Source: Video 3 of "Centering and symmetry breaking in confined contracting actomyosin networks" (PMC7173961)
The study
The authors enclose cytoplasmic Xenopus laevis egg extract in cell-sized water-in-oil droplets. Inside, actin assembles into a bulk network that myosin contracts continuously towards one point, the contraction center. Particulates from the extract collect there into a dense aggregate. The authors study what sets the position of this aggregate in the droplet.

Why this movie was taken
It belongs to experiments following aggregate position over time in spherical droplets of different sizes. One droplet is shown by spinning disk confocal microscopy. The grey signal is GFP-Lifeact, which labels the actin network; the aggregate appears as a dark exclusion zone bordered by dense network. No magnetic force is described for this movie. The methods for such tracking give 30 s intervals for 1 h, starting several minutes after sample preparation. The printed clock reads 00:00 on both first and last frames, probably minutes:seconds restarting after 60 min. Scale bar 20 µm.

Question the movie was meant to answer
Where is the aggregate in the droplet over time, does its position change, and how is the surrounding actin network distributed?

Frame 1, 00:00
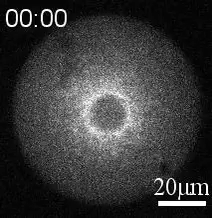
The actomyosin network in this droplet of frog egg extract is already contracting around a single, nearly central point. The extract supplies actin, its nucleators and turnover factors, myosin II and an energy source, but no nucleus or living cortex. Filaments assemble throughout the bulk, myosin pulls the crosslinked network inward, and disassembly near the center returns subunits that diffuse outward to be reused. In other work on this system, that cycle sustains inward flow for an hour or more. The flow also sweeps up particulates, which pack into the aggregate.

Here GFP-Lifeact reports a dense actin shell around an exclusion zone roughly 15 µm wide, in a droplet about 78 µm across. Network density falls off outward in all directions, as expected if converging flow concentrates filaments faster than turnover removes them; one frame cannot show the flow itself. The shell is slightly patchy, but the network has no strongly favored side, and the aggregate lies within a micron or two of the droplet's middle in this plane.

The experiment asks whether that position is actively maintained. A centering force should hold the aggregate here, whereas without one it could wander or, if an attachment to the boundary dominates, be pulled toward the edge.

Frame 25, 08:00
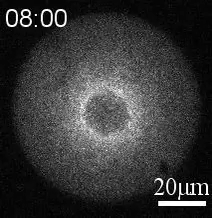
The contraction center stays within about 2.5 µm of the droplet's middle, but it wanders around it instead of resting there. The aggregate starts nearly 2 µm off, passes within 1 µm of the middle by about 03:00, reaches 2 µm off on the other side by 05:30, then swings back to lie about 2.5 µm off at 08:00, close to where it began. The reversal is not a return to the middle, so it gives little evidence for a restoring force; fluctuating contraction around the aggregate would look the same.

Meanwhile the exclusion zone widens from about 15 to 17–18 µm, mostly within the first four minutes. Inward flow is probably still delivering particulates that pack onto the aggregate, with growth slowing as the extract is depleted. A vertical shift bringing its wider part into the confocal plane could look the same.

GFP-Lifeact still reports a dense shell all around the aggregate and a falling density outward, with almost no loss of signal in the outer droplet. The network has therefore kept its radial organization around the moving center, which implies that assembly and turnover are continuing; contraction without renewal would have left the outer droplet depleted.

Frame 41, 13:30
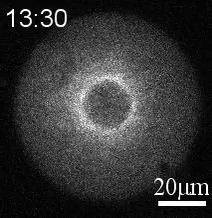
The contraction center makes a larger excursion and, for the first time clearly, comes back to the middle. From about 2.5 µm off center at 08:00 the aggregate drifts to roughly 4 µm off by 10:30, then comes back by a different path to about 1 µm from the middle by 13:00–13:30, at up to about 1 µm per 30 s. A return of this size makes a restoring influence plausible, but one return does not separate it from free wandering. The drift probably reflects a momentary imbalance in contraction around the aggregate.

The actin shell sharpens and the exclusion zone reaches about 19 µm, mostly after 10:30. Because the shell first becomes more diffuse and then crisp, vertical motion of the aggregate through the confocal plane probably contributes, alongside possible particulate accumulation.

GFP-Lifeact reports slightly more network on one flank of the aggregate, the side opposite its sideways displacement at 10:30. This mild asymmetry persists after recentering, so it could be a lag in network redistribution, but density alone does not reveal the forces.

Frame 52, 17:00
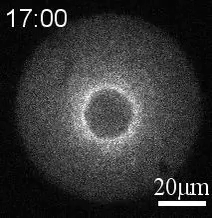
The contraction center crosses the droplet's middle and lingers off center on the far side, so the system tolerates small displacements rather than holding one exact point. From about 1 µm off at 13:30, the aggregate passes almost exactly through the middle at 14:00 and lies about 2.5 µm off by 15:30. It then hovers roughly 2–3 µm off through 17:00. At this scale viscous drag leaves no inertia to carry it past the middle. A simple restoring force would therefore stop it there, and the crossing probably reflects fluctuating contraction or slow network rearrangement, with weak centering superimposed.

GFP-Lifeact reports that the dense shell travels with the aggregate and stays closed, which suggests network keeps being delivered from all sides. The mild excess on one flank fades to about half during the crossing, and the aggregate moved roughly at right angles to it, so that asymmetry does not predict the motion.

The exclusion zone widens by about another micron, to roughly 20 µm, with a crisp edge; particulates are probably still being added, though a small vertical shift could look the same.

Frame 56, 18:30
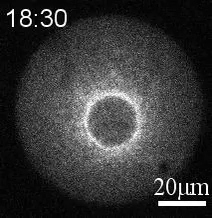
The contraction center keeps moving away from the middle instead of settling. The aggregate drifts steadily in roughly one direction, reaching about 5 µm off center relative to the droplet, its largest excursion so far. Any centering force is therefore too weak to prevent a sustained imbalance, probably uneven contraction or transient coupling between the network and the boundary. Because the drift persists over 90 s, it is unlikely to be simple thermal jitter of so large an aggregate held in a network.

GFP-Lifeact reports a closed shell that has become about a tenth brighter, now slightly thicker on the trailing side, facing the droplet's middle. More network lies on that side, so inward flow may deliver more filaments there. Network left behind by the moving aggregate, or a change in the confocal section through the shell, could look similar.

The exclusion zone stays near 20 µm, so the aggregate moves without clear further growth.

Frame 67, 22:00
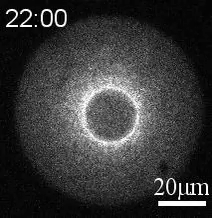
The contraction center reverses at once and moves back toward the middle. From about 5 µm off center at 18:30 the aggregate returns without a pause, to about 4 µm by 19:30, 3.5 µm by 20:30 and 2.5 µm by 22:00. This second return from an excursion of 4 µm or more strengthens the case for weak centering. The inward motion is fastest in the first minute, when displacement is largest, and then runs at roughly 0.6–0.7 µm per minute, broadly as a springlike pull against drag would act, although one noisy track cannot establish a force law.

GFP-Lifeact reports a denser, broader halo on the flank facing the middle and a thinner one opposite. The dense flank, trailing at 18:30, now leads, so network left behind by the moving aggregate cannot by itself explain the asymmetry. The larger network region on that side may supply more filaments and pull harder, or pressure from fluid moving through the network may push the aggregate; density cannot separate these.

The exclusion zone stays near 20–21 µm, so the return involves no clear growth.

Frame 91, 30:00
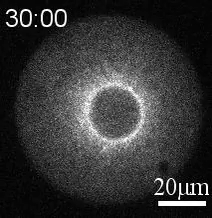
The contraction center completes its return to the middle but does not stay there. The aggregate moves from about 2.5 µm off center to within about 1 µm by 25:00–26:00. It drifts back out by roughly 1 µm by 27:30, pauses, then moves sideways after 28:30, ending a little over 3 µm off in a different direction. This excursion is so far smaller than the one before 22:00, which fits weak centering that limits displacement while fluctuating contraction keeps disturbing the position. One bounded track still cannot exclude slow, confined wandering.

GFP-Lifeact reports a closed shell throughout, again with a broader halo on the flank facing the middle at 30:00. A milder bias on that flank remains even near center, so displacement alone probably does not set it; locally uneven assembly or slow turnover could contribute. A short spur projects from the shell for about a minute around 25:30, and a similar strand joins the shell at 30:00. Both are probably actin bundles, but their role is unclear.

The exclusion zone stays near 21 µm, and the network keeps its outward density gradient, consistent with continuing renewal.

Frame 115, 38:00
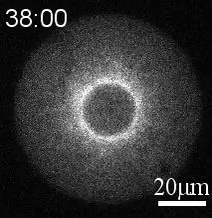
The contraction center extends its excursion, stalls, and then recenters. The aggregate creeps from about 3 to over 4 µm off center by 32:00, stays there until 35:00, then covers roughly 3.5 µm in three minutes to lie within 1 µm of the middle by 38:00. This third return from an excursion of 4 µm or more strengthens the case for centering. Unlike the return after 18:30, which began at once, it follows a stall of about three minutes. That suggests an intermittent opposing pull that lets go, or a network that must rearrange before net force shifts.

GFP-Lifeact again reports a broader halo facing the middle while the aggregate is displaced, and the aggregate then moves that way. Some of this bias survives recentering, so it cannot be read directly as force. The shell looks slightly softer at 38:00, perhaps from a small vertical shift. The short strand is gone by 30:30, after a single 30 s interval, through turnover, incorporation or leaving the plane, so it cannot be shown to have driven the later return.

The exclusion zone remains near 21 µm.

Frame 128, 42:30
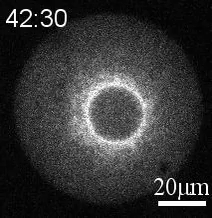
The contraction center does not stay at the middle. It begins a new excursion within about a minute, so recentering here has not produced a stable resting place. The aggregate drifts from within 1 µm of center to nearly 3 µm off by 40:30, pauses until 42:00, then moves about 1.4 µm in 30 s to lie about 4 µm off. Such stepwise outward motion probably reflects uneven contraction or intermittent boundary coupling; any centering is weak enough at small displacements to be overridden.

GFP-Lifeact already reports a broader halo on one flank at 38:00, and the aggregate moves away from that flank. This weakens the idea that the denser side pulls harder. Fluid pressure, network trailing behind, or a density bias unrelated to net force remain possible.

The shell stays closed but becomes brighter and crisper all around within one 30 s step at 41:00, while the outer network does not change. A small vertical shift explains so abrupt a change better than gradual network packing. The exclusion zone, at 21–22 µm, shows no clear growth.

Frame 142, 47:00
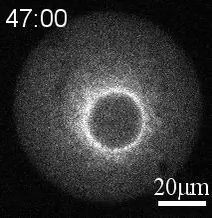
The contraction center pauses, then pushes out to its largest displacement so far, so the roughly 5 µm limit suggested by earlier excursions was not a fixed bound. The aggregate stays about 4–5 µm off center until 44:30, then moves roughly 2.5 µm relative to the droplet, partly sideways, reaching 6–7 µm off by 47:00. The stall before 35:00 ended in recentering but this one ends in outward motion, so a stall does not predict a return. A sustained imbalance, perhaps uneven contraction or network coupling to the boundary, is probably outweighing any centering influence. The aggregate is still about 20 µm from the nearest edge, so it has not become polar.

GFP-Lifeact reports a broad halo on the flank roughly facing the middle and a thinner shell on the leading side. The aggregate moves obliquely away from the denser side, so density does not show which way net force acts. The shell remains closed and the exclusion zone stays near 22 µm, showing no clear growth.

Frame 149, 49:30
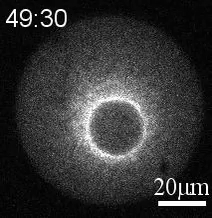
The contraction center holds off center and then moves out again, with no sign yet of a return. The aggregate stays about 6–7 µm from the middle until about 48:30, then shifts nearly 2 µm outward relative to the droplet within a minute, reaching about 8 µm off by 49:30, its largest displacement so far. Any centering influence is still being matched or outweighed, probably by persistently uneven contraction or by network coupling to the boundary. About 20 µm of extract still separates the aggregate from the nearest edge.

GFP-Lifeact reports a halo that now lies more directly behind the aggregate, toward the middle, while the leading flank keeps only a narrow dense shell. This probably reflects the unequal network volumes on the two sides: more filaments converge from the deeper side. Network lagging behind the moving aggregate would look similar, and density does not show the force balance. The closed shell and outward density gradient suggest continuing assembly and turnover, and the exclusion zone stays near 22 µm.

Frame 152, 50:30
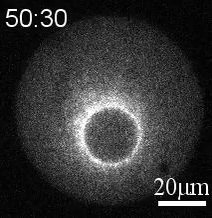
The contraction center speeds up outward, so the imbalance moving it is now growing or meeting less resistance. Relative to the droplet, the aggregate moves about 1.7 µm in the first 30 s and about 2 µm in the next. This is the fastest displacement noted so far, and it leaves the aggregate 10–11 µm off center with about 17–18 µm of extract between its exclusion zone and the nearest edge. A network link to the boundary that tightens as the aggregate approaches would give such a speed-up, as would a restraining connection giving way; no discrete link is visible. Two steps cannot show that the center has committed to the edge.

GFP-Lifeact reports a brighter, more compact halo on the flank facing the middle and extending around one side. The aggregate also slides sideways, so this halo is not directly behind its motion, which weakens a simple wake as the full explanation and fits greater supply from the deeper network. The shell stays closed and the exclusion zone remains near 22 µm.

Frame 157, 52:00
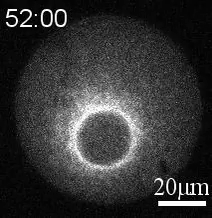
The contraction center keeps moving outward but much more slowly, so the burst before 50:30 was not the start of a steadily accelerating run to the edge. Relative to the droplet, the aggregate slides sideways by nearly 1 µm per 30 s until 51:30 while gaining only about 0.3 µm outward each time, then advances about 1 µm outward in the last 30 s. It ends about 12 µm off center, its largest displacement so far, with about 16 µm of extract between its exclusion zone and the nearest edge. The slowdown weakens the idea of a boundary link that steadily tightens on approach. It fits better a restraint that briefly gave way, or fluctuating contraction, while any centering remains too weak to turn the aggregate back.

GFP-Lifeact reports that the halo, heavier on one side, spreads slightly more evenly around both flanks while staying thin toward the near edge. Greater supply from the deeper network probably explains this pattern, although the newly thickened flank also trails the sideways motion. The exclusion zone stays near 22 µm.

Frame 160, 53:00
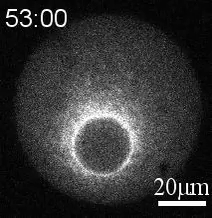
The contraction center picks up speed again, so the slowdown before 52:00 was temporary and the case against boundary attraction is weaker than the last note implied. Relative to the droplet, the aggregate moves about 1.5 µm in each 30 s, now almost straight outward. It reaches about 15 µm off center, with 12–13 µm of extract between its exclusion zone and the nearest edge. A steady, radially directed approach fits network coupling to the near boundary, with myosin contraction drawing the two together; a persistent imbalance in the bulk network could do the same. No discrete link is visible, and the aggregate is not yet polar.

GFP-Lifeact reports a deeper halo facing the middle and a shell narrowed to a thin band on the leading side. Greater supply from the deeper network and network trailing behind the aggregate probably both contribute, and this motion cannot separate them. The exclusion zone widens slightly, by about half a micron, which could reflect a vertical shift rather than growth.

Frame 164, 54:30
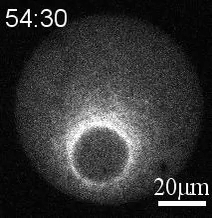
The contraction center keeps heading for the near boundary, so the outward run is now sustained and no longer resembles the earlier, self-correcting excursions. Relative to the droplet, the aggregate advances slightly under 1 µm in the first 30 s and about 1.5 µm in each of the next two. It ends about 19 µm off center, with 8–9 µm of extract between its exclusion zone and the edge. A springlike centering force should be strongest this far out, so the outward pull must have grown with it or the centering influence has weakened. Myosin contracting network that is coupled to the near boundary is the likeliest cause, although no discrete link is visible.

GFP-Lifeact reports a deep crescent of network facing the middle, while the leading shell becomes fainter and less crisp. The shrinking volume ahead probably supplies fewer filaments, although a slight vertical tilt or shift could soften that edge too. The exclusion zone stays near 23 µm, so the aggregate is relocating without clear growth.

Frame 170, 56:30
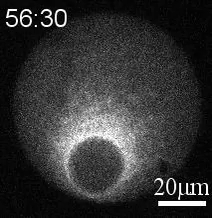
The contraction center nearly completes its run to the boundary, and the droplet is becoming polar, though the aggregate has not clearly touched the edge. Relative to the droplet, the aggregate moves about 3 µm in the first minute and 1–2 µm in the second. It ends about 24 µm off center, with only 3–4 µm of extract ahead of its exclusion zone. The slowdown probably reflects rising drag as fluid and network are squeezed out of the narrowing gap, or little contractile network remaining there; a late centering pull is also possible.

GFP-Lifeact reports a crescent facing the middle that becomes broader and more diffuse, while the leading shell thins to a faint band close to the edge. The network therefore still concentrates around the displaced center, now supplied mostly from one side. That this dense side faces away from the motion fits boundary coupling overriding bulk contraction, although no link is resolved. The exclusion zone stays near 23 µm.

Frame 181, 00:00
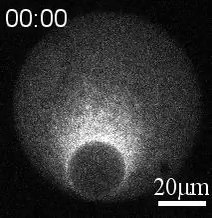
The contraction center comes to rest at the droplet boundary, so the system ends the hour polar. The aggregate moves about 1.5 µm outward in the first minute, then less than 1 µm over the remaining two and a half, with almost no movement after 58:00. It ends roughly 26 µm off center, with no more than about 2 µm between its exclusion zone and the edge. This decelerating approach, with no rebound, fits a boundary that blocks further travel, perhaps with adhesion and drag in the narrowing gap. It shows no late centering pull, but the movie ends too soon to call the state permanent.

GFP-Lifeact reports a dense crescent reaching deeper toward the middle, while the leading band fades almost completely. Network therefore probably converges from one side, and its persistence suggests that assembly and turnover continue. The exclusion zone stays near 23 µm, so growth did not drive this last step. Over the hour, repeated recentering gave way to capture at the edge, probably as boundary coupling outweighed weak centering, though no link was resolved.

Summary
Droplets of frog egg extract sustain a contracting actomyosin network. Actin assembles throughout the bulk, myosin pulls it inward, and turnover recycles subunits, as other work on this system shows. The flow packs particulates into an aggregate, which GFP-Lifeact outlines as an exclusion zone inside a dense shell.

At 00:00 the aggregate lies within 2 µm of the droplet's middle. Its exclusion zone widens from about 15 to 20 µm by 17:00, then more slowly to 21 µm by about 23:00 and nearly 23 µm by the end. For the first eight minutes the aggregate wanders within about 2.5 µm of the middle. It then makes three excursions to 4–5 µm, each followed by a return to within about 1 µm, by 13:30, 26:00 and 38:00. Weak centering against fluctuating contraction probably explains this.

The excursion that starts after 38:00 does not reverse. The aggregate is 6–7 µm off center by 47:00, about 12 µm by 52:00 and 19 µm by 54:30, and ends about 26 µm off, nearly at the edge. The shell becomes a one-sided crescent facing the middle. Boundary coupling probably outweighed centering, but no link or flow was resolved.

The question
The movie answers the positional question clearly in the imaged plane. The aggregate stays within about 5 µm of the middle for 42–44 minutes (00:00, 18:30, 42:30), moves decisively off center (52:00), and comes to rest within about 2 µm of the boundary from 58:00 (final 00:00).

Network distribution is also clear. A nearly symmetric shell with density falling outward becomes thicker toward the middle and thinner toward the near edge, and finally a deep crescent.

What sets the position is answered only partly. Repeated returns support weak centering and the late run shows that it can be overcome. The study's magnet movies show both outcomes: one displaced aggregate recenters within a few minutes of the magnet's removal, another keeps moving outward. One droplet, viewed in one plane without force or flow measurements, cannot identify the mechanism or show a dependence on droplet size.

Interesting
1. The aggregate moves in pauses and runs, with a burst between 49:30 and 50:30. Network links to the boundary may form and break. In similar extract droplets, cutting the network between aggregate and boundary lets the aggregate move back to the center, and individual bridges were hard to image by confocal microscopy (PMC7295813), so seeing no link here does not argue against one. The stepping is fairly certain, its cause is not. Faster volumetric imaging of actin near the interface, with boundary adhesion raised or lowered, would test this.

2. The densest network lies behind the aggregate during its final run (52:00 to the end). Density therefore does not predict the direction of net force; fluid pressure, unequal network supply or a trailing wake could matter. The pattern is certain, the explanation open. Flow maps with tracer particles, plus laser cuts on each flank, could separate these.

3. The exclusion zone widens fast early and only slowly afterward, by about 2 µm between 23:00 and the end. Particulate supply may be running down. No jump in size marks the start of the final run, so growth probably does not trigger the escape directly, although a slowly growing aggregate could still favor it. Confidence is moderate, because vertical shifts alter apparent width. Z-stacks would measure true volume, and clarified extract or added beads would test whether supply and aggregate size affect escape.

